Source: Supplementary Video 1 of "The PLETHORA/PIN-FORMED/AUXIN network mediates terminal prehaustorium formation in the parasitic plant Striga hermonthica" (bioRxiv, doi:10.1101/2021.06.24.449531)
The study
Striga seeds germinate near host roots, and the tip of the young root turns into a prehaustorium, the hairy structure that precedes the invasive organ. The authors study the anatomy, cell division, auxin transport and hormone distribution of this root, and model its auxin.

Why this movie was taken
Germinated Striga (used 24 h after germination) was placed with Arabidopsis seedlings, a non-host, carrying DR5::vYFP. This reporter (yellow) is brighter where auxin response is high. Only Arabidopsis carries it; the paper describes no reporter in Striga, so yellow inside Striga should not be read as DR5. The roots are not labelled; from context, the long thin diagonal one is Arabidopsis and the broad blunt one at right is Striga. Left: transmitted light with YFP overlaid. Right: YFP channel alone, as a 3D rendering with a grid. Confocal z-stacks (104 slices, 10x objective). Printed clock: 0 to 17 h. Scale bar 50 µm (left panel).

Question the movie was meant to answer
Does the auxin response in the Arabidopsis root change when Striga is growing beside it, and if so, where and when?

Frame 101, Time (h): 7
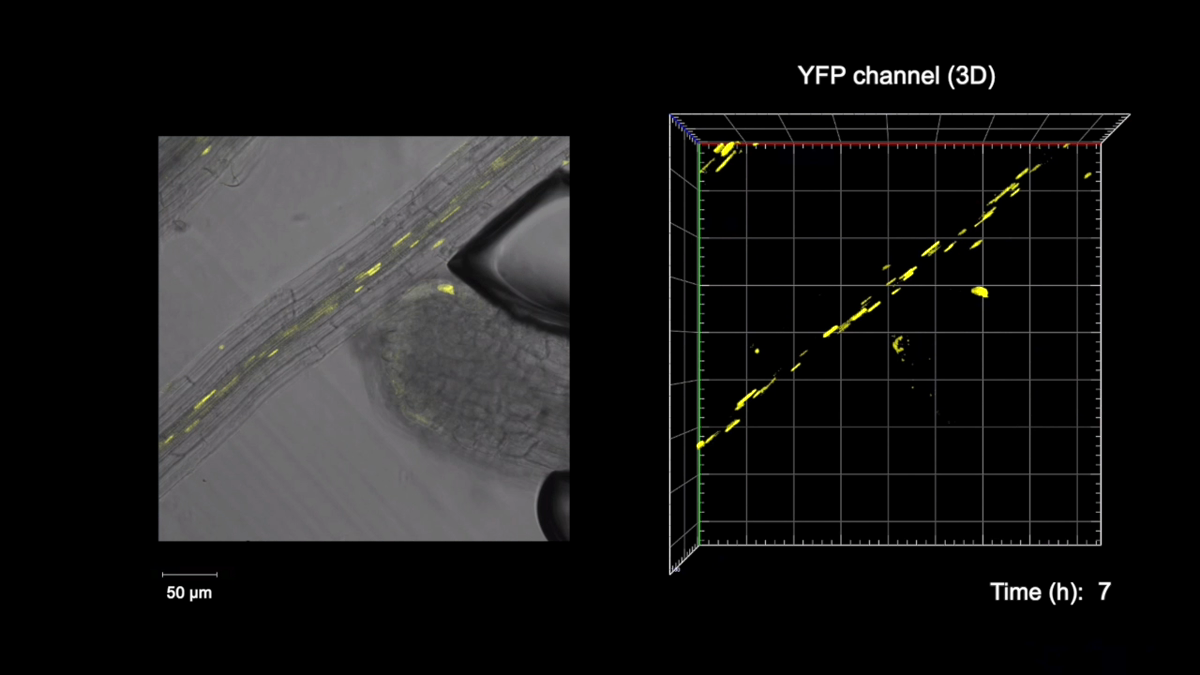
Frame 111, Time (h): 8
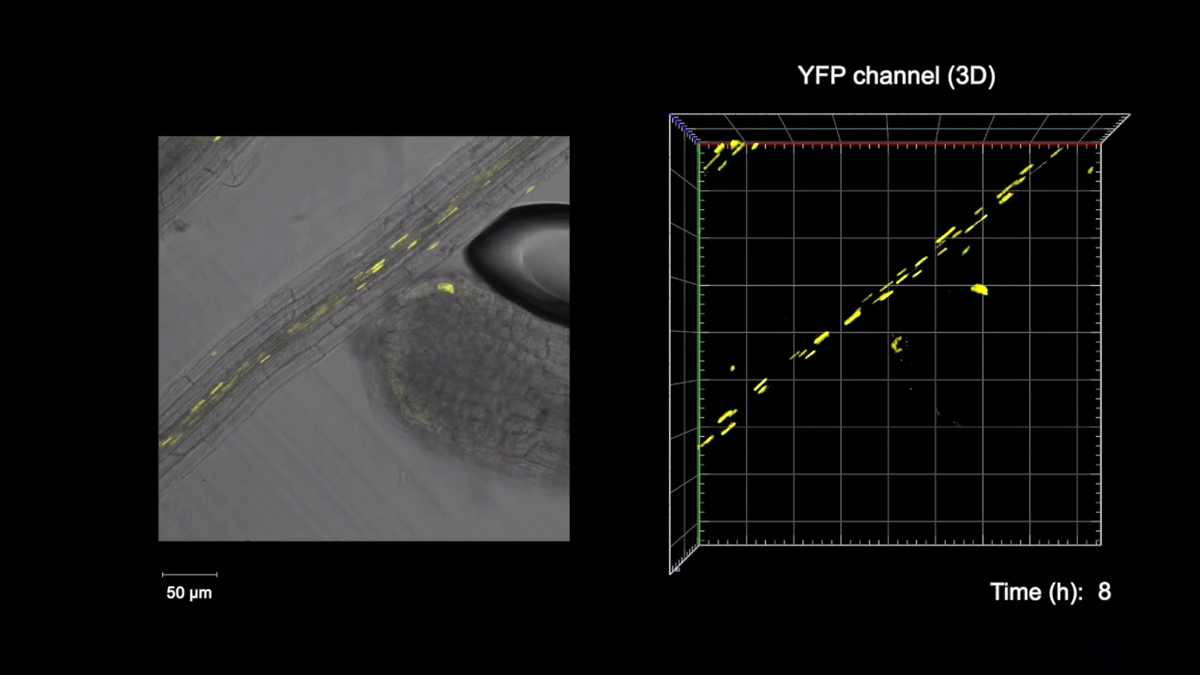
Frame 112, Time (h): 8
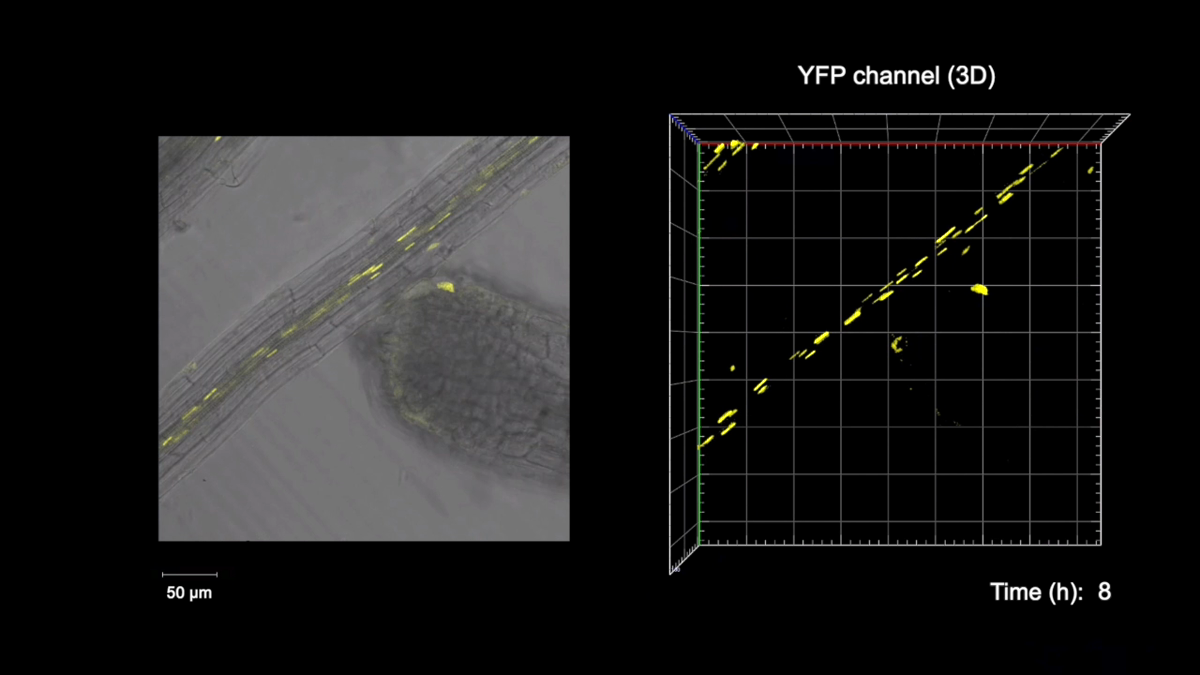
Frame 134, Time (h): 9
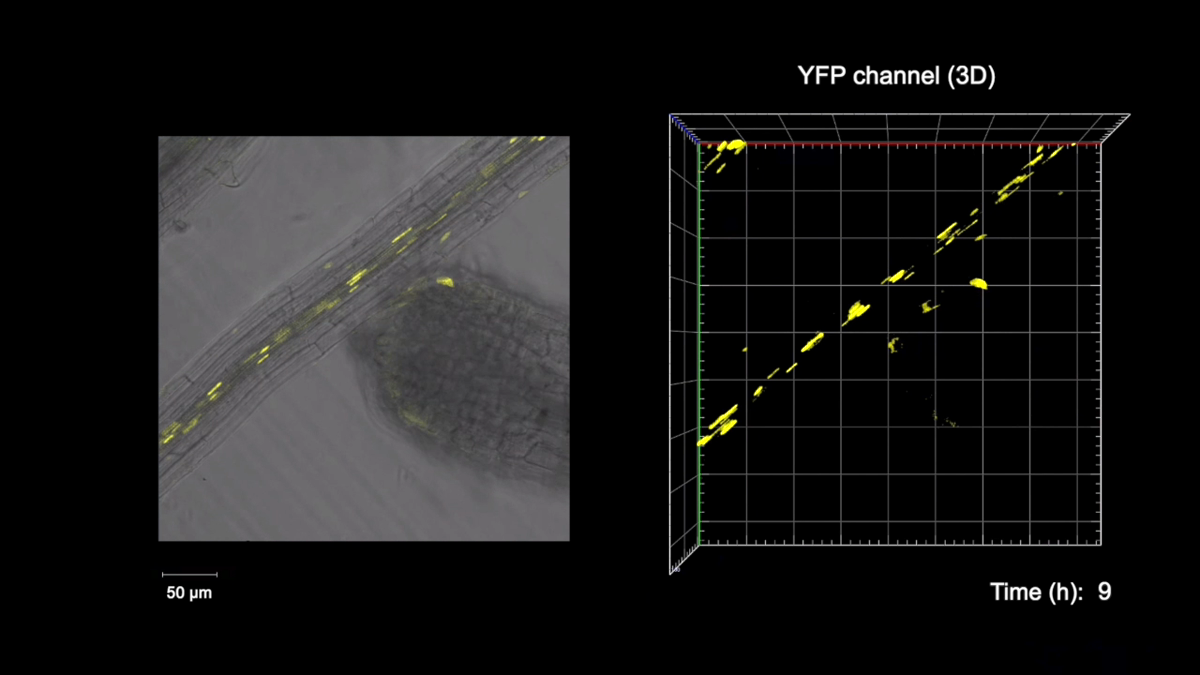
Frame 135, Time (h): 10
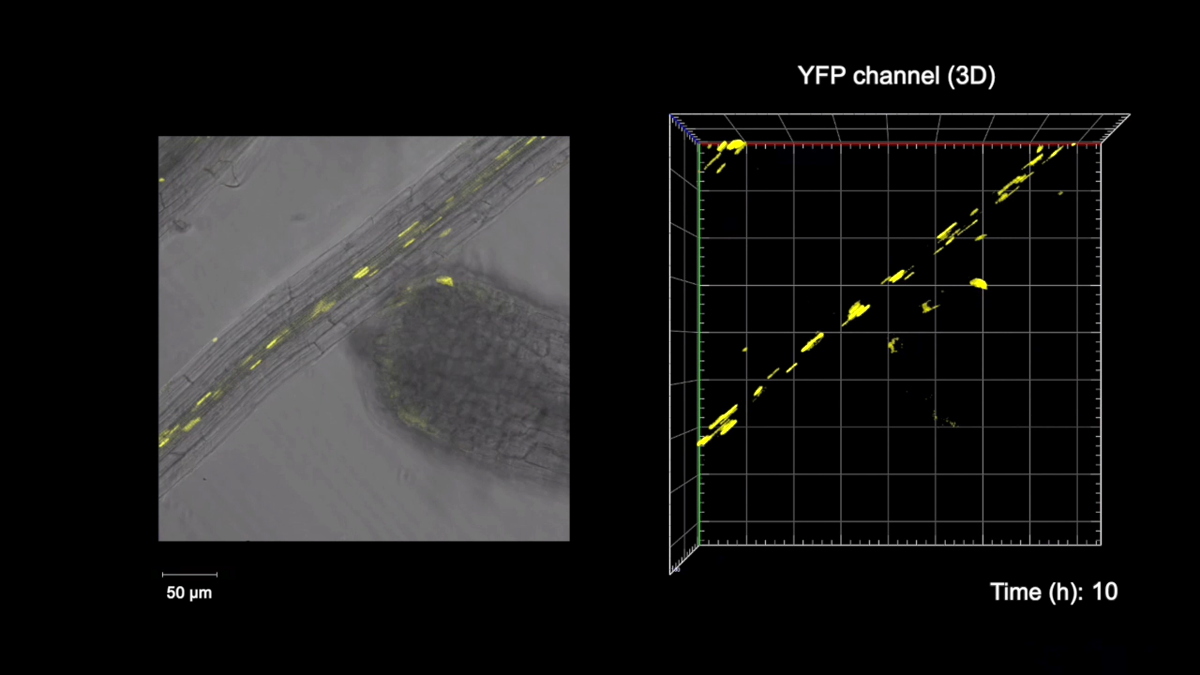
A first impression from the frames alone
DR5-positive bodies shuttle along a mature root and repeatedly come into register. Seen: compact bodies shift by tens of micrometres along the axis between stacks, some back and forth and in opposite directions, while cross-walls and Striga's flank patch stay nearly still. They gather into sets about 50–65 µm apart and disperse again. Known: actin and myosin XI-i move Arabidopsis nuclei. Inference: nuclei in adjacent stele files are highly mobile and may be transiently aligned, so snapshot DR5 clusters can mimic local auxin maxima. Neighbouring cells lighting up in turn is the main rival.

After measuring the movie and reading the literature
Glowing spots wander along a mature root
In all three recordings scored (3 of 3), bright spots reporting auxin response in mature Arabidopsis roots, probably cell nuclei, shift along the root between images, and in the main recording two well-isolated spots go back and forth over 28 to 38 micrometres; no lining-up beyond chance was found.

What could not be tested comes first. These movies carry no nuclear or membrane marker and none lacks Striga, so identity, motor and confinement to one cell stay open, and the register tests would miss brief events.

The reader claimed that DR5-positive bodies shuttle along the mature root and that they repeatedly come into register, 50-65 µm apart. The first holds in 3 of 3 recordings; the second in none.

I straightened the root from frame 103 and followed the bodies against the tissue. Cross-walls move at most one pixel between stacks, Striga's patch a median 0.25 µm. Bright bodies move a median of about 4 µm per stack and 12 µm over ten. The long-lag figure may partly reflect switching between bodies. Two isolated flank bodies are the cleanest cases, and both reverse: one jumps 16.7 µm between frames 114 and 117, returns, goes out and retreats; the other sweeps 38 µm. Automatic tracks did no better than their null and are not relied on.

The reader's main rival was neighbouring cells lighting up in turn. In both lower-flank moves over 9 µm the old place emptied to background within one stack, too fast for YFP decay. Of five shorter moves four dimmed the old site and one brightened it, which overlap of a long body can explain. One body moving is far likelier. Spindle shape suggests a nucleus. An apparent passage across a projected wall by the upper-flank body counts against this unless the wall lies in another layer.

Sustained register was not found. The halves of the stele are no more alike at the same moment than at shifted ones (0.025 against 0.070 ± 0.023), while injected synchronous bodies are detected, less strongly in Video 3. No 50-65 µm spacing appears. Neighbour steps correlate weakly but positively in all three (0.08, 0.14, 0.10), so full independence is not shown.

Motion recurs in Video 3, where Striga does not reach the root, and in the second half of Video 2. One contact-free root suggests that contact is not needed. Larger steps in the main movie cannot be ascribed to Striga: one root each, and the figure labels this root 31 h although the clock stops at 17 h.

The paper treats only brightness. Back-and-forth nuclear travel is known in Arabidopsis root hairs, paired directed migration in founder cells. What remains new is the stele setting and a modest caution: fine positions of DR5 spots are not fixed sites. The paper's cortex brightness result is untouched. A constitutive nuclear plus membrane marker, imaged every few minutes without Striga, would settle identity; latrunculin or myosin xi-i mutants the motor.

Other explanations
1. Neighbouring cells light up in turn: about 5%. Against: old site emptied in 2 of 2 moves over 9 µm, intermediate positions visited. For: 1 of 7 moves left a brighter old site (a 5.6 µm move, shorter than the body).
2. Stage drift, sliding or projection change: about 2%. Against: walls and Striga patch still, bodies moving oppositely at once. Fit or stage jitter may cause the small positive step correlations.
3. Mobile non-nuclear bodies: about 10%. For: diffuse stele signal, streaming, apparent wall passage. Against: few compact spindles.
4. Brief real register below detection: about 20%. For: in Video 3 two bodies in adjacent lateral positions converge at frames 54-73 and part; tests calibrated only for sustained synchrony. Against: 0 of 3 recordings above chance.
5. Lateral-root founder migration: about 5%. Against: reversals and motion along the whole imaged length, no paired division seen.
6. Striga contact raises motility: cannot tell. Mean steps 4.9 against 2.5 and 2.9 µm, lag-1 image correlation 0.68 against 0.87 and 0.85; one root each, different magnification, clock doubtful.

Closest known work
Nearest: PMC13200780 (opened by passages): Arabidopsis mature root-hair nuclei move back and forth throughout the hair; wip123/wit12 nuclei are rounder and less mobile; myosin XI-i involved. Same: shuttling elongated nuclei in mature root cells. Differs: root hairs, not stele or flank cells; no DR5. Left as new: only the cell setting and the caution about reading DR5 spot positions.
PMC3982112 (opened by passages): review of plant nuclear movement including actin, myosin XI-i and parasitic contacts; passages read give no stele shuttling.
PMC8227676 (opened by passages): neighbouring pericycle founder nuclei migrate together to a common wall before division; directed and paired, unlike here.
Tamura et al. 2013 seen only as cited. PMC12183276, PMC12530092 not opened.

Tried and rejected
Automatic tracks as evidence: rejected, null yields as many or more (33/32, 14/17, 55/65). Flattening of displacement as proof of confinement: withdrawn, nearest-body switching can produce it. Pair-distance register test: biased by merging, replaced by half-stele correlation with injected control. 'Never line up' and 'independent': narrowed, since brief events are undetectable and step correlations are slightly positive. First centre-line fit failed, redone. Contact-induced motility: not claimed. Frames before 103 not quantified (focus, bubbles). First half of Video 2 not scored (fades). Searches without a direct match: checks.

